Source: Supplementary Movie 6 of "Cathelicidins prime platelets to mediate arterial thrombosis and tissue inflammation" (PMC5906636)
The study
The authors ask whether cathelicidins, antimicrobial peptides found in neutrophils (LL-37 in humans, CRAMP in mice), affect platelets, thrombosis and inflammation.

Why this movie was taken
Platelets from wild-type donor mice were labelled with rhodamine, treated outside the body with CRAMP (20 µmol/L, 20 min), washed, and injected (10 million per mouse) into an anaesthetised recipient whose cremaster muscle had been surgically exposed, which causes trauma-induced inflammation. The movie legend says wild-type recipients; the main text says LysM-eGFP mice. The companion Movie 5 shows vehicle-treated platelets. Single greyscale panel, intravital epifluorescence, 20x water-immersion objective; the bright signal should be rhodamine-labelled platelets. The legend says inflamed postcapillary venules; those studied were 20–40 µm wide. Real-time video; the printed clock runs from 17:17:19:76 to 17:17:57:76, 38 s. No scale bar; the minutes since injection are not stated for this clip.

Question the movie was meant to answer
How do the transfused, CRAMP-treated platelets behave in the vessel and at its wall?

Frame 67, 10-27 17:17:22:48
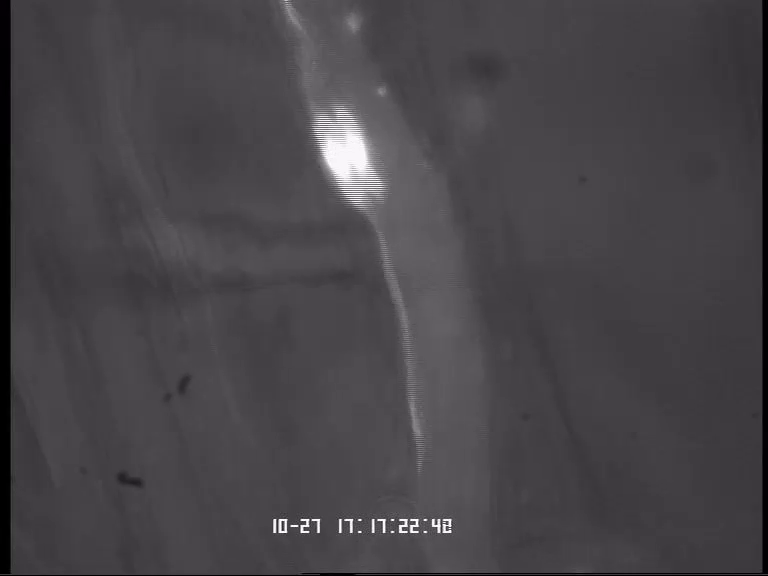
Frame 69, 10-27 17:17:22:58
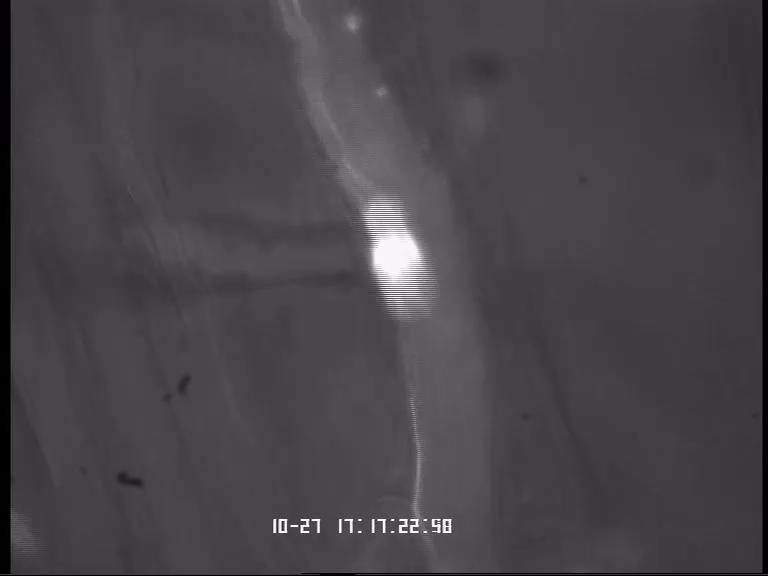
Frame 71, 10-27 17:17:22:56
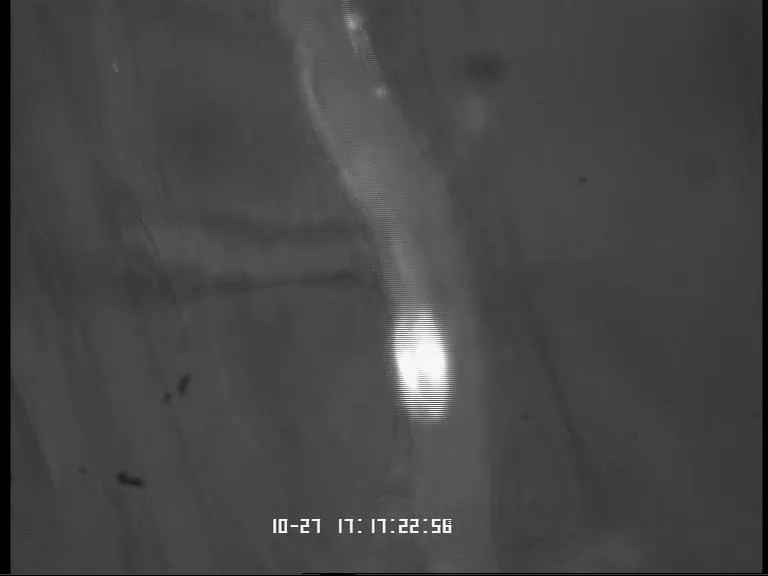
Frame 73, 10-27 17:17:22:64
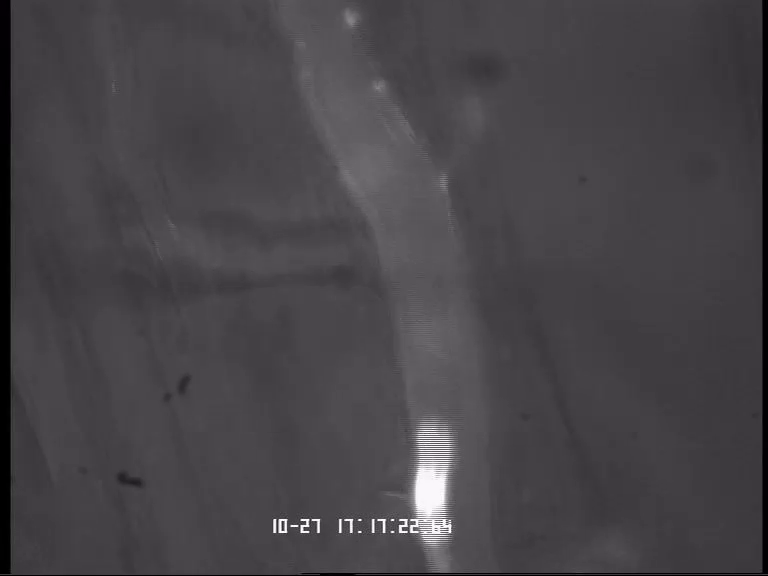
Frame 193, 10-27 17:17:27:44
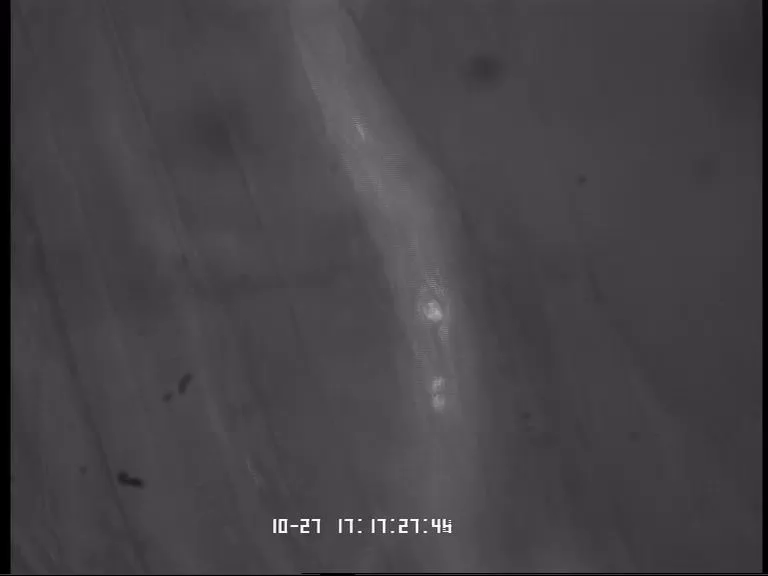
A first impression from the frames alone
Saturating labelled masses recur although donor platelets should be a small minority. Seen: very bright masses, some about half the lumen wide, pass about a dozen times without being captured. A bright body also crosses the neighbouring vessel near frame 325. Established by arithmetic and normal counts: 10 million injected platelets are probably under 1% of the circulating pool. Inference: aggregates formed by random mixing in the blood would contain few labelled platelets and look dim. Such brightness suggests enrichment in donor platelets, so clumping during CRAMP treatment, washing or injection, or selective donor-donor binding. The vehicle clip showed only a few small bright masses, but that is one vessel against one. If this is pre-injection clumping, it would confound the reading of adhesion.

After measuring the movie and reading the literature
Bright bodies in venule, origin cannot be told
In a film meant to show treated platelets sticking to a vessel wall, very bright compact bodies kept rushing past in one vessel, and the film cannot tell clumps of injected platelets from other cells that took up the dye.

Wild-type platelets treated with CRAMP were injected to film their tethering in venules. The first reader saw saturating masses pass and argued that they must be donor-rich, perhaps clumped before injection. The tests that would decide this (the suspension, two donor colours, a leukocyte label) cannot be run on one greyscale clip, and the mass balance that could be run leans against it.

The bodies are real. Eighteen passages exceed a fixed brightness and 9 of the 18 are clipped, one of these being a streak bundle; the vehicle clip has 2, none clipped, and the contrast holds at all six thresholds. This is one vessel against one, on different days.

Their apparent size misleads. One body goes from about 40 to 20 pixels wide and back within 160 ms. Its signal varies 1.6-fold, and that of a neighbour-vessel body doubles as it sharpens, so focus and clipping explain much but not certainly all. The largest body stayed broad. Length is mainly blur from a 40 ms exposure. In focus, 20 pixels is inferred to be 5-11 um.

If the signal is donor platelets, so small a body drawn at random from blood with 0.5% donors would hold less than one. Random mixing is then a poor account. But the passage rate implies 0.4-4 million circulating bodies, leaving 2-26 injected platelets each even if the whole dose clumped. Label in view was 4.9-8.6 times the vehicle clip's, and 3.0-4.1 times with bright objects removed. Clumping cannot add label; time since injection, dose, flow, focus or stray dye must differ.

Dye-loaded leukocytes fit the size and the numbers. Rhodamine-6G in blood stains all blood cells. Against them, the masses are up to 30 or more times brighter than rolling bodies and do not roll. Platelet-coated neutrophils seem too rare at about 0.6%. Arrival by at least three inlets argues against one shedding site.

Figure 6 and Supplementary Figs 5 and 6 do not report the masses. The aggregation test used 5 umol/L LL-37 in human PRP and does not test spun, CRAMP-treated mouse platelets. PMC3176312 already warns of handling-activated transferred platelets.

Seen: clipped compact bodies in one CRAMP clip. Untested: what they are and why. I put donor-rich clumps at 38% and dye-loaded leukocytes at 35%. The clip does not show that the adhesion result was confounded.

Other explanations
(a) Dye-loaded leukocytes, host cells stained by carried-over dye or donor cells co-purified in PRP: 35%. For: in-focus size; 0.4-4 million bodies is a plausible share of roughly 1e7 circulating leukocytes (inference from normal counts), for host cells; rhodamine-6G given into blood stains all blood cells (PMC3176312); more label than the vehicle clip; lumen brighter than tissue in both clips, about 91 v 72 and 82 v 67, which free dye, backscatter or autofluorescence could cause. Against: brightest bodies are over 30 times the median rolling body in the same vessel and do not roll; co-purified donor cells alone would need 4-40% contamination of the dose. Untested: no leukocyte channel.
(b) Donor platelets on neutrophils, or selective donor-donor binding after injection: 13%. For: Fig. 6c shows more platelet-neutrophil aggregates after CRAMP. Against: only about 0.63% v 0.27% (read from plot); for neutrophils that is inferred to be some ten thousand circulating bodies, far below the 0.4-4 million implied. The same mass balance limits donor-donor binding.
(c) Shed upstream emboli: 10%. For: sloughing aggregates are described after LPS; local shedding would escape the whole-circulation mass balance. Against: at least three inlets carried bright bodies; host-dominated emboli would be dim unless dye-stained.
(d) GFP bleed-through, early-bolus or optical effects as the main cause: 4%. Defocus alone does not create the integrated-brightness tail.

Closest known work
Nearest: PMC3176312 (opened). Same: warns that transferred labelled platelets are a small minority easily activated by handling, that rhodamine-6G in blood stains all blood cells, and shows sloughing aggregates and circulating platelet-neutrophil aggregates after LPS. Differs: no CRAMP, endogenous platelets labelled. PMC10114025 (opened): review reporting that Salamah et al. saw LL-37 aggregate isolated platelets while this group did not in PRP. PMC7565973 (opened): CRAMP-related platelet activation in psoriatic mice; no circulating masses in the passages read. PMC4876317 (abstract only): circulating platelet aggregates in VWD-2B mice. PMC5906636 (opened): source. Left as new: only that this one clip contains 9 clipped passing bodies, which the parts of the paper read do not mention.

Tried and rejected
Apparent width as aggregate size. Streak length as body length. Duplicate or spliced frames: none. Platelets per mass: not measurable because of clipping, unknown gamma and a unit uncertain from 5 to 22 thousand. Velocity-based total-signal ratio of about 12: withdrawn as the main figure because only 11 vehicle pairs were matched; replaced by the velocity-free 4.9-8.6. Earlier statement that signal is constant through focus: withdrawn. Gain difference as sole cause: unlikely, rolling bodies match, but those need not be equally labelled. The first analysis script failed on memory and was rerun.

